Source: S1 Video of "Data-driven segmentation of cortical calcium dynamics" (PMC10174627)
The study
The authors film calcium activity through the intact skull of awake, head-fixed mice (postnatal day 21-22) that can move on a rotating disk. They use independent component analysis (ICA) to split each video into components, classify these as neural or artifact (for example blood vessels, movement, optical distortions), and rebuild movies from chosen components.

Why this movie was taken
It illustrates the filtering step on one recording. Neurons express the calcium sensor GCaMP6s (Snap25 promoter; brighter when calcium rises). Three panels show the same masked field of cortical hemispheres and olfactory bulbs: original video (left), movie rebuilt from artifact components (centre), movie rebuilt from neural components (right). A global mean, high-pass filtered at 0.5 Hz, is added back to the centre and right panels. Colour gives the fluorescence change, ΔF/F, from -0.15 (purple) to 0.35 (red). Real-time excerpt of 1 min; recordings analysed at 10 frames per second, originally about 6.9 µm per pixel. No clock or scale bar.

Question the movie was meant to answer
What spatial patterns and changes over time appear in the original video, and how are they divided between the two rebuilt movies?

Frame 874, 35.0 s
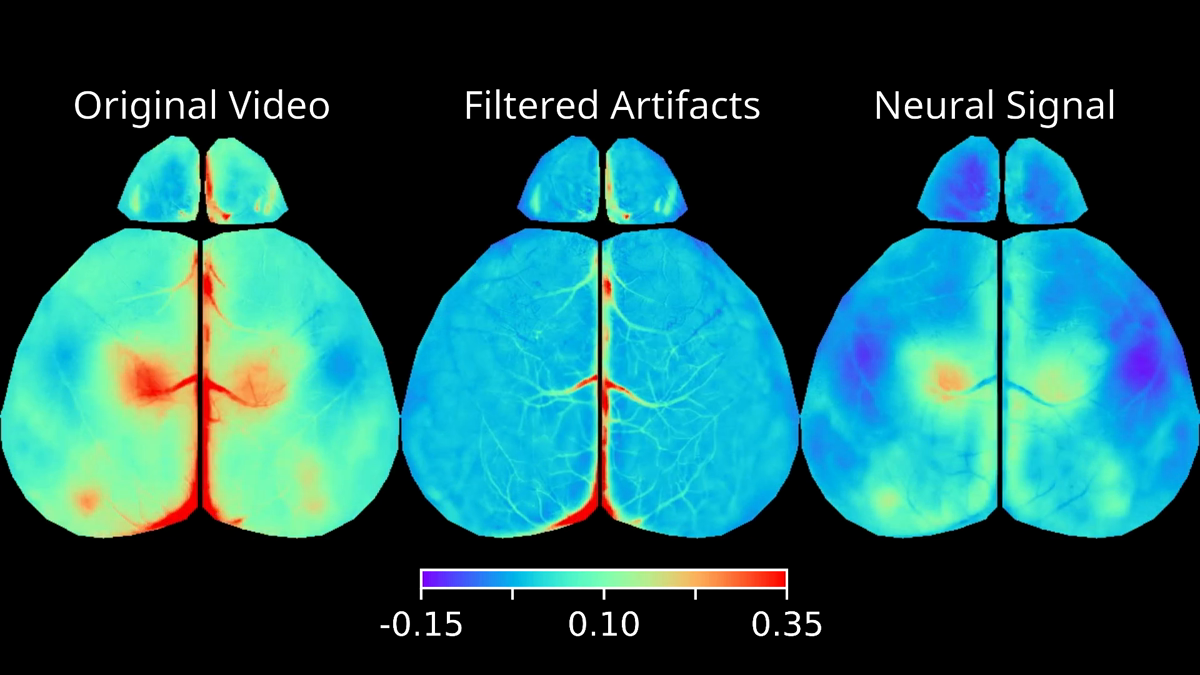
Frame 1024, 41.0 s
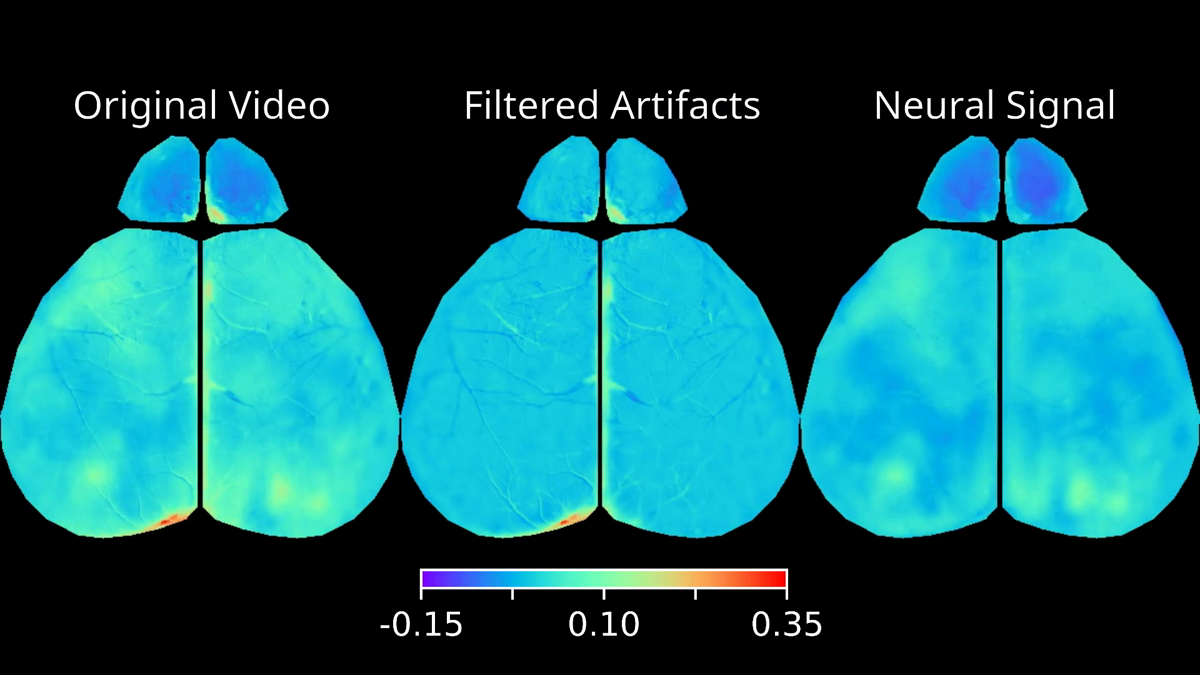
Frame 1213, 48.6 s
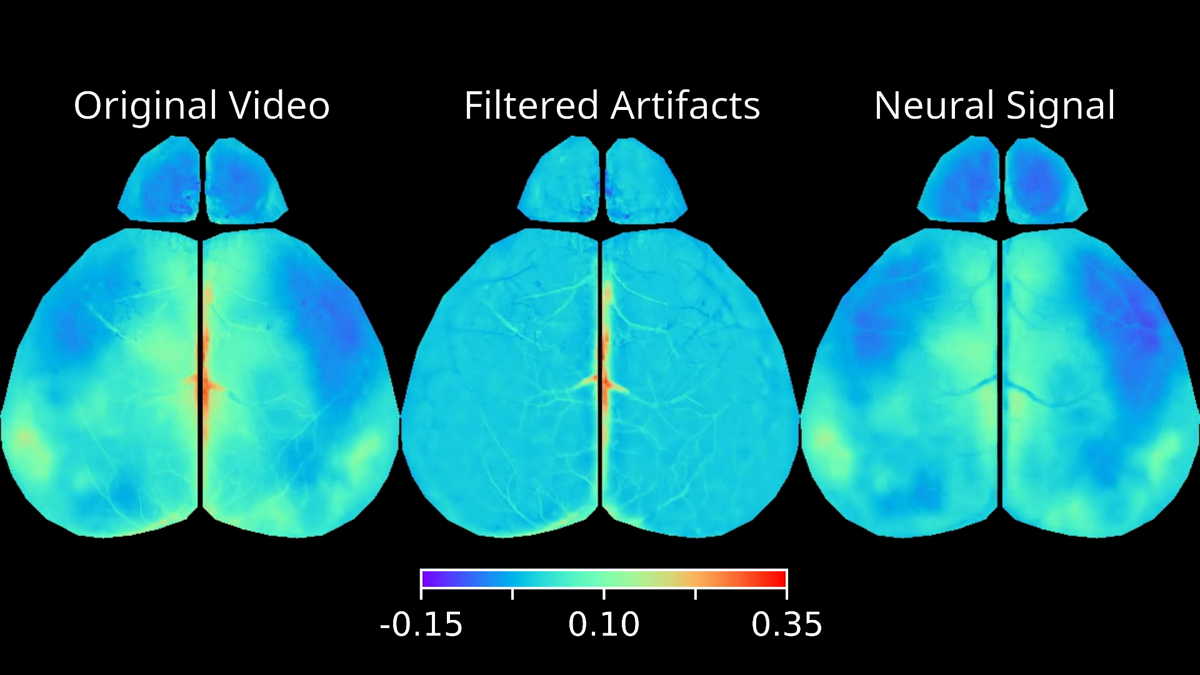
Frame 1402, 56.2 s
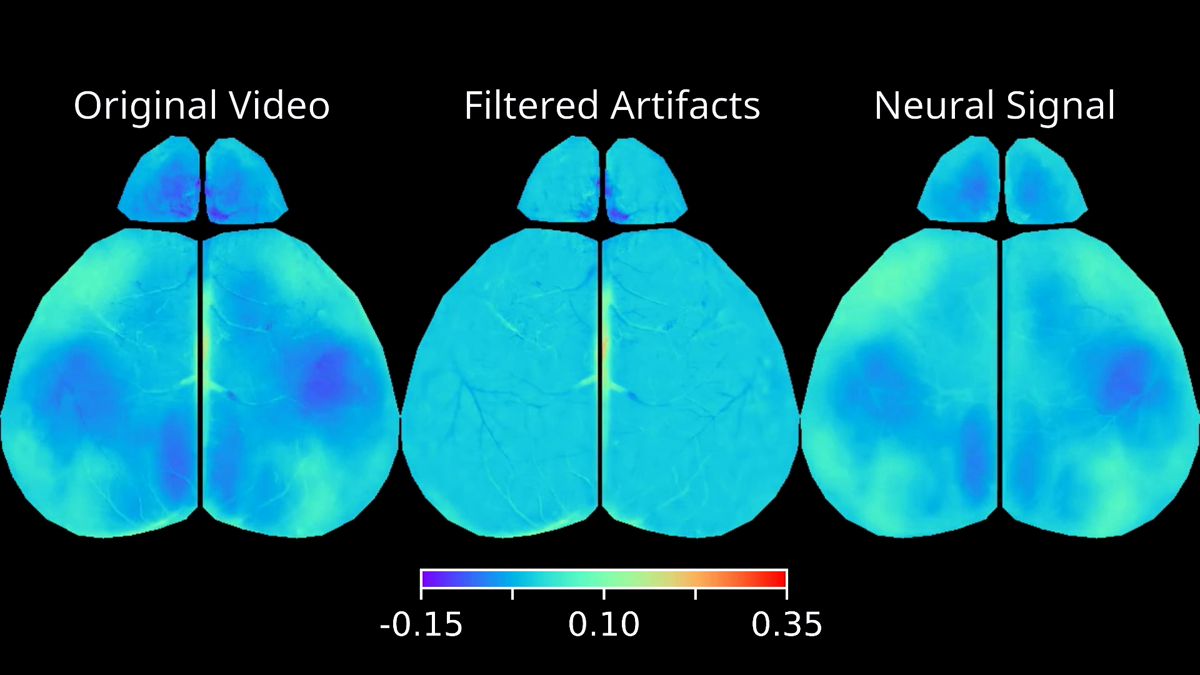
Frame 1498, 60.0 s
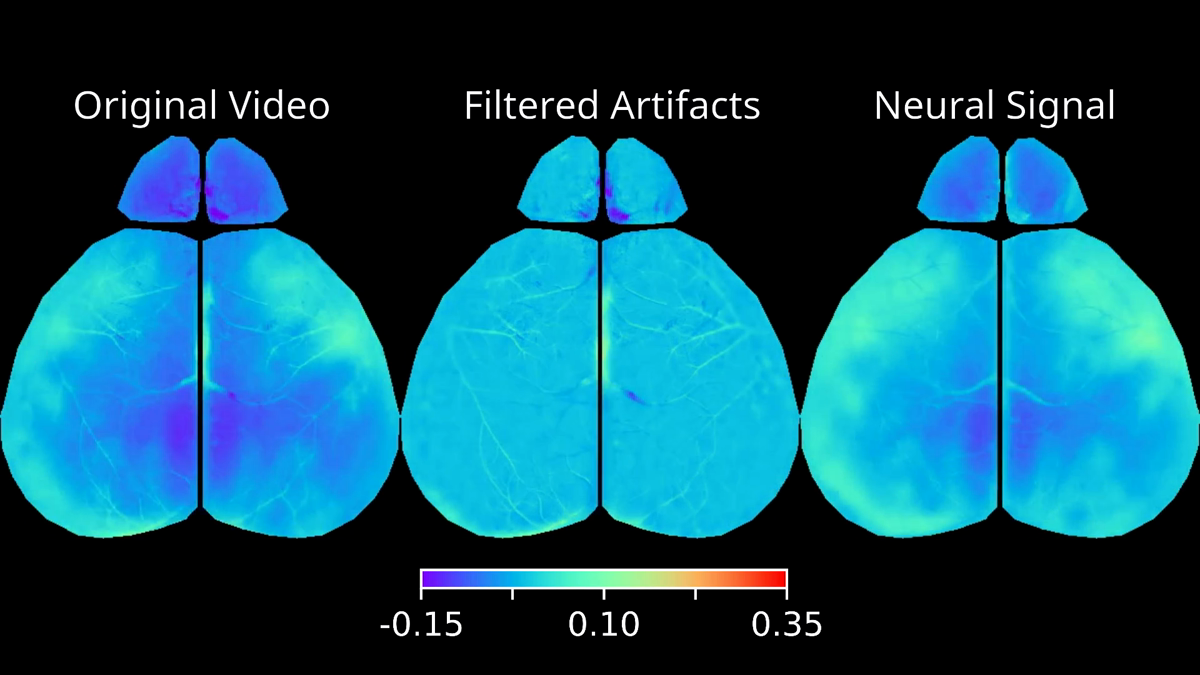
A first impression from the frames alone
One activation leaves a lasting bright strip, and a crossing vessel split into a bright stub and a dark outer part; the earlier similar surge did not. Seen: before about 34 s the crossing vessel is one fairly even line and the strip is near baseline between surges. After the 35-38 s event the strip is raised by about 0.10, the vessel has bright medial stubs and a darker outer part, and both persist to 60 s through every cortical state. The posterior sinus end goes lower instead. After the 3-6 s surge the same vessel returned to its earlier look. Inference: neighbouring gains and losses of light suggest a small residual displacement of brain or sinus under the skull; a new venous filling state is the alternative. A step that does not relax can bias ΔF/F baselines and ICA for the rest of the recording.

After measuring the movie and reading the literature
Midline vein brightens after activity, then slowly fades
After one of four bursts of brain activity in films of what looks like one mouse, the midline vein returned to normal, then brightened over about four seconds while the outer part of a vein draining into it darkened, and both began to fade, which fits a temporary change in blood filling better than a brain left shifted sideways under the skull.

The tests that would settle the cause (reflectance, raw-frame registration, locomotion, the rest of the recording) cannot be run on this movie. The full pattern follows 1 of 4 surges, in what looks like one animal.

The first reader saw something real but misread its timing. After the whole-cortex surge at 35-38 s, the strip beside the midline, probably the sagittal sinus, is about 0.15 dF/F brighter for most of the remaining movie. The crossing vein has bright medial stubs and a dark outer part, strong on the right and faint on the left. The original panel shows the same, so the rebuild did not invent it.

It is not a step left by the surge. At 39.5 s strip and stubs are back at their earlier level; they then climb for about four seconds. The stub/outer mismatch falls by nearly half between 47 and 59 s, though recovery is incomplete at the end. The first surge had a weaker aftermath: a dip, a strip rise by 10-16 s and a return by 25-33 s, with hardly any split. The posterior sinus declines slowly after both surges.

A sideways shift should leave a bright edge beside a dark edge. The change instead has one sign and is centred on the vessel. Pre-event variability explains 55-85% of it in the stub and outer segments, an in-plane gradient at most 11%; a simulated shift gives 97-99%. The authors use the same paired-sign rule for movement. Against this, left-side texture moved up to 0.22 px, one left oblique vessel fits neither pattern, and the template is not a raw image. Depth movement remains open.

The best reading is that sinus and vein mouths hold less blood for some tens of seconds while the upstream vein holds slightly more. This is inference from one wavelength. In S2 a small delayed rise follows one surge, and the opposite sign follows the other. Medial and outer segments can thus differ in either direction, which a single lasting slip would not predict. Why one surge gave the full effect is unknown.

The paper plots sinus and crossing vessel as separate components (Fig 1C) and ties midline vascular components to motion (S9). I did not open every figure, including Fig 10 and S13. The nearest paper opened, PMC11931294, reports midline and dural veins losing blood at locomotion onset with differing recovery; haemodynamic contamination of fluorescence is established (PMC12119086). What remains new is a delayed aftermath and a vein split into opposite changes, seen once. Baseline or ICA bias was not tested.

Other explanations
Depth displacement, defocus or pressure of brain on sinus (about 18%): can give single-signed change and slow recovery; not excluded. If it acts by squeezing blood out it merges with the favoured reading.
In-plane residual displacement (about 7%): predicts paired bright and dark edges; gradient R2 at most 0.11 in the stub and outer segments against 0.97-0.99 for a simulated shift. For it: the 0.18-0.22 px left-side shift, and a roughly 1 px offset of the vessel profile during the surge in some segments, which suggests movement during the surge itself.
ICA or display artefact (about 3%): the change is in the original panel.
Drift unrelated to surges (about 2%): strip was falling from 20 to 33 s and at baseline at 39.5 s.

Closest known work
PMC11931294 (passages opened), nearest: draining veins at the sagittal sinus and meningeal veins lose blood at locomotion onset and recover differently. Same: neighbouring midline veins diverge around movement. Differs: scored in 0-5 s after onset, haemoglobin imaging, 9-12-month mice. What is left as new is only the delayed, tens-of-seconds aftermath and opposite change within one vein, seen in full once.
PMC12119086 (passages opened): haemodynamic occlusion changes GFP fluorescence at locomotion, with the sagittal sinus suspected as a contributor. Differs: no long aftermath or split vein in what I read.
PMC4181491 (search abstract only): most dural vessels constrict during locomotion.
PMC4764666 (Gao and Drew 2016; long-lasting dural constriction as cited): could not be opened, and may already cover the slow aftermath.

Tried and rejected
Step held from the surge: rejected by the 39.5 s return to baseline. In-plane shift as main cause: gradient test with simulated control and profiles. ICA-only effect: present in original. S2 as overlapping excerpt: best coarse frame correlation 0.92, no exact match. First registration control badly posed, redone: row shifts recovered well, 0.5 px column shifts read as only about 0.1-0.2, so registration cannot rule out sideways shift and that rests on the gradient test. First colour decode failed and was redone. Surge size as full explanation: not supported, but only two S1 events.

